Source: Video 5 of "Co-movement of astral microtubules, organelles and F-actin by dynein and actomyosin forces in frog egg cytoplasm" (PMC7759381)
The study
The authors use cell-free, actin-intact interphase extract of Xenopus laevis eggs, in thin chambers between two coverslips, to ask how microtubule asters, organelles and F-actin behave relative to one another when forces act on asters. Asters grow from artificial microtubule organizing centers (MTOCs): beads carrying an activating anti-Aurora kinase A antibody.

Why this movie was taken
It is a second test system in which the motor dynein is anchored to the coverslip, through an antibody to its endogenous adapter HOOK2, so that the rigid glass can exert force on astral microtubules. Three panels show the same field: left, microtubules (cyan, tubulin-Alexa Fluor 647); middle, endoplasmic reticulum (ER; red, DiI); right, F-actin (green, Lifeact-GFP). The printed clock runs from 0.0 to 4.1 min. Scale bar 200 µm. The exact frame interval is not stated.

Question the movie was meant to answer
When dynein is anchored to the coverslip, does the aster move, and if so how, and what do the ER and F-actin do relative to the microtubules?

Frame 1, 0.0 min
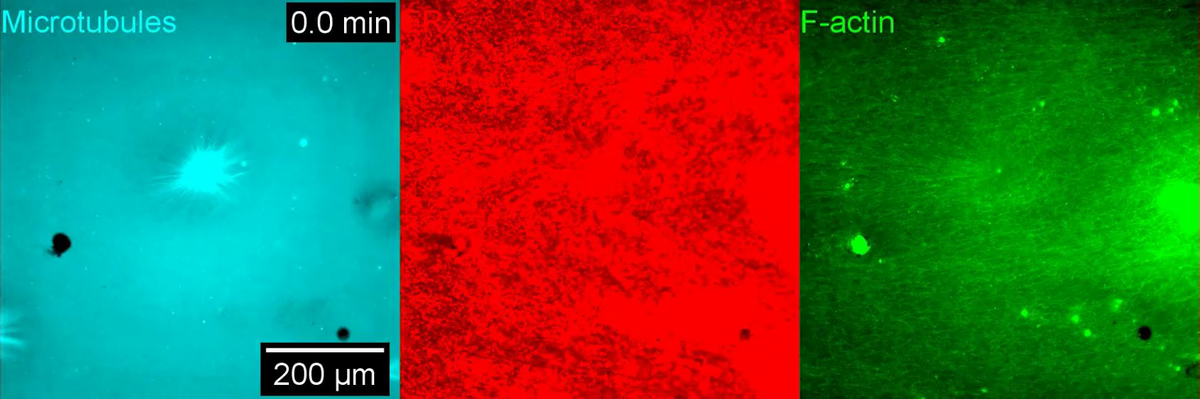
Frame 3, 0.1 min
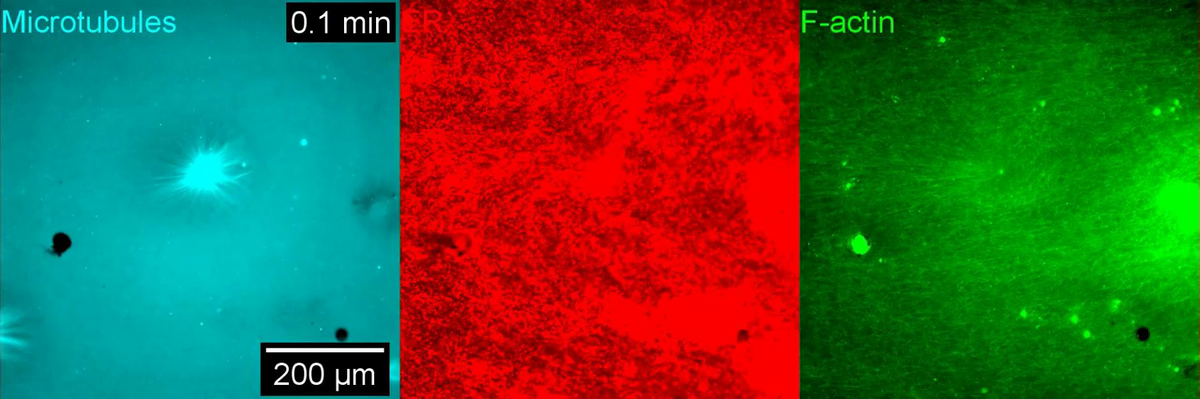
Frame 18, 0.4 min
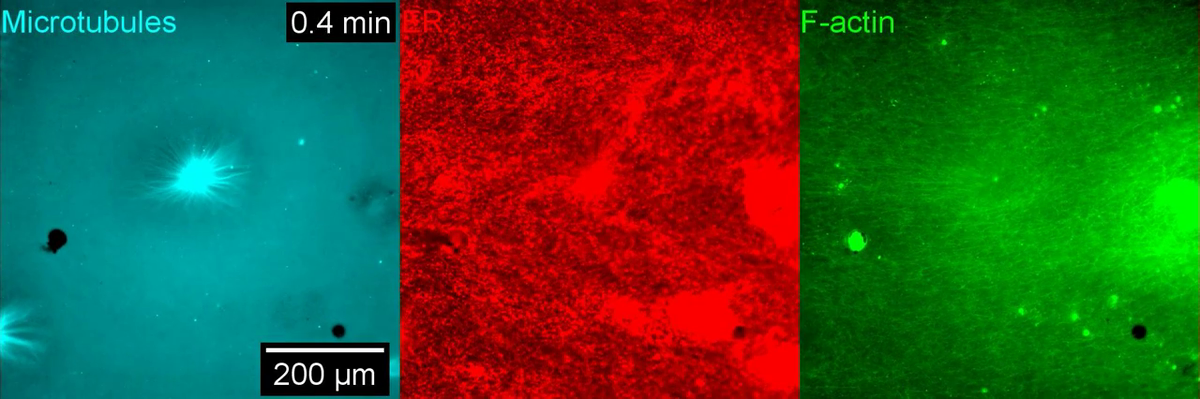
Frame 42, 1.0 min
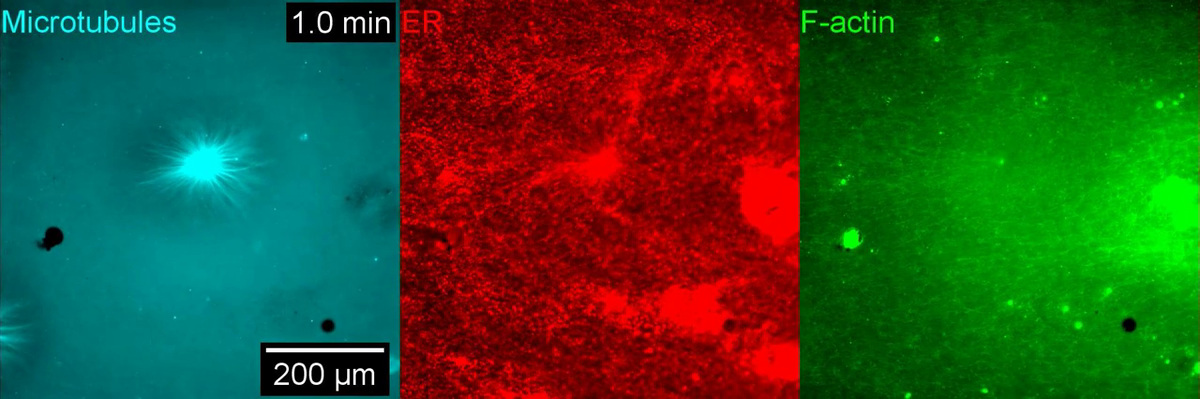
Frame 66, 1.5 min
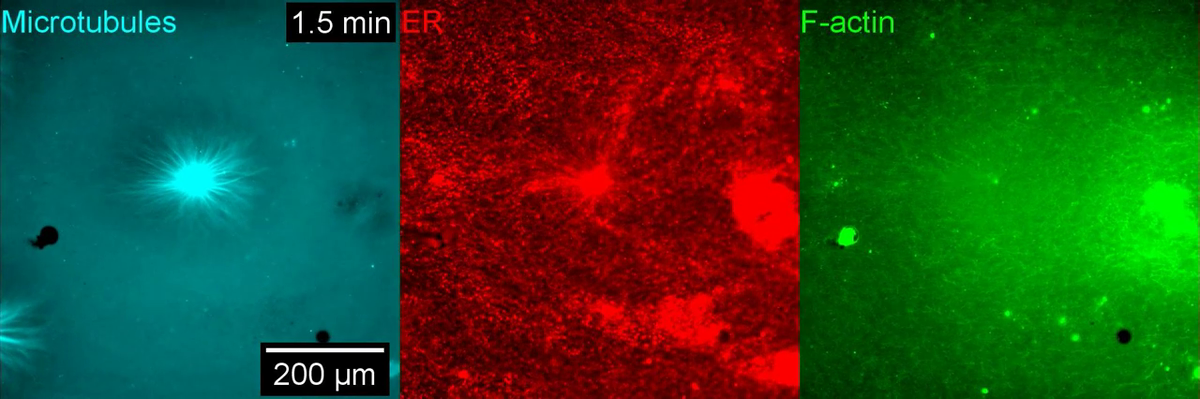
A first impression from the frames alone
The aster travels a loop with the same handedness in every cycle, apparently without spinning. Frames: the extremes of the central speck keep one order throughout: nearest the dense F-actin mass (about frames 11, 53, 106, 157), then nearest the second aster's side (about 16, 66, 114, 163), then farthest from the mass (about 26, 81, 133), then farthest from the second aster's side (about 38, 91, 141). This is clockwise as displayed for about three turns. The long ER arms keep their bearing, so the aster seems to translate around the loop without rotating. The earlier notes treat two out-of-phase swings, not a directed orbit. Inference: the pull is handed around the aster rim instead of alternating between two opposite sides. Dynein or rays beside the currently winning sector could be recruited next, giving a circulating wave of attachment. A built-in torque, initial conditions or flow geometry could also fix the handedness.

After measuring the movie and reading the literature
Frog aster circles without spinning, already plotted
In one movie, a microtubule aster on dynein-coated glass travels about 3.7 clockwise circles (as displayed) without measurable spin, which the paper already plots as a circular path; nothing here shows that the direction is built in or that the pull is handed around the rim.

An aster pulled from all sides by motors fixed to glass could sit still, swing to and fro, or circle. In this movie it circles. I tracked the F-actin speck at its centre, the ER centre and the tubulin core, and they agree. Velocity turns clockwise as displayed in 58 of 58 steps, 3.7 turns in 4.1 minutes, at about 1.3 µm/s, on a loop roughly 25-28 µm wide. The file holds only 60 distinct images. Microtubule and ER rays keep their bearing to within about 16° while the centre goes through about 1320°, and the method recovers an added spin. The same kind of F-actin tracking on Video 9, without HOOK2 glass, finds no orbit. The observation is right.

It is also in the paper. The text describes "translational movement in a circular pattern", Figure 4B plots this loop over successive turns, and the authors attribute it to an instability they will study elsewhere. In the passages I read they do not discuss handedness.

The cause and mechanism are untested. Whether the direction is built in needs many independent asters with known camera orientation, and that cannot be done here. What can be counted speaks against a firm claim. Of two other HOOK2 movies, one runs clockwise and one counter-clockwise as displayed. The two asters of Video 6 move in phase with nearly the whole field, so they are one event. The second aster in this movie is clockwise in only 42 of 58 steps and began the other way. Independent swings keep one sense this long in 14% of simulations. Camera orientation is not stated. Dynein stepping has a chiral bias, but goes both ways. A circular path whose direction is chosen by chance is the simplest account; this is inference.

A wave of attachment around the rim is neither shown nor excluded. Microtubule signal around the centre is lopsided in a way that rotates with the orbit, but haze, saturation and channel timing can contribute, and any circular path needs a rotating net force.

One by-product is weaker than it first looked. Cytoplasm follows the aster less with distance, which rules out stage motion here. Beyond 240 µm about three quarters of sites turn the other way, but that count lies within a shuffled null and is one-sided: 0 of 55 clockwise to the right and below, 18 of 18 clockwise at upper left. The angular pattern and near-field amplitude suit incompressible return flow; amplitudes at 185-215 µm do not. The paper shows such compensating flow only for separating asters. Interest is low.

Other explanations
(1) Intrinsic dynein chirality fixes handedness, about 10%. For: Videos 5 and 6 and three short Figure 5F arcs are clockwise as displayed; cytoplasmic dynein has a net right-handed helical preference (PMC4137274) and a directional side-step bias (PMC4569553). Against: Video 7 is counter-clockwise as displayed; Video 6 MTOCs move in phase (R = 0.92) with nearly the whole field (0.7-1.0), so they count once; dynein helicity goes both ways; no aster spin.
(2) Two independent linear swings that look circular, about 12%. For: 14% of simulations show no reversal. Against: matched amplitudes, steady speed.
(3) Carriage by flow, neighbour or stage, about 3% for Video 5. Against: motion is largest at the MTOC and decays; far tracers do not share the orbit. Not excluded for Video 6, where nearly the whole field co-moves.
(4) Tracking or compression artefact, under 1%: F-actin, ER and MT tracks agree.
(5) A travelling wave of dynein attachment is a possible mechanism within the best account; untested.

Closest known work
Nearest: PMC7759381 (opened, the source). Same movie and same loop plotted. Left over: a number for spin, the statement that displayed sense differs between movies, and a description of the far field. None changes the finding.
PMC13640693 (opened at keyword passages): incompressible cytoplasm with balancing inflow between separating asters; no orbiting aster or HOOK2 in the passages found.
PMC4137274 (opened at keyword passages): dynein-coated beads helix both ways around microtubules with a right-handed preference; motor scale, not asters.
PMC4569553 (opened at keyword passages): dynein rotates gliding microtubules with a directional bias; not asters.
PMC5838244, PMC10911390, PMC7616086: search abstracts only, not opened; related mechanics, no orbiting aster on anchored dynein in the abstracts. My searches found no paper on handedness of orbiting asters; theory outside open PMC was not reachable.

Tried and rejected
Stage shaking or drift in Video 5: rejected by decay with distance. Universal handedness: not supported, Video 7 is counter-clockwise as displayed. Video 7 as a mirror image of Figure 5: landmarks do not match clearly, left open. Spin: none within about 16°, with an added-rotation control. Ring asymmetry as an attachment wave: confounded by haze, 551-1399 saturated core pixels and channel timing. Far-field site counts as proof of counter-circulation: not significant under joint time shuffle. Top MTOC of Video 6 by MT centroid: poor, keratin speck used. Video 9 by MT core: failed; repeated with the F-actin speck and shows no orbit.

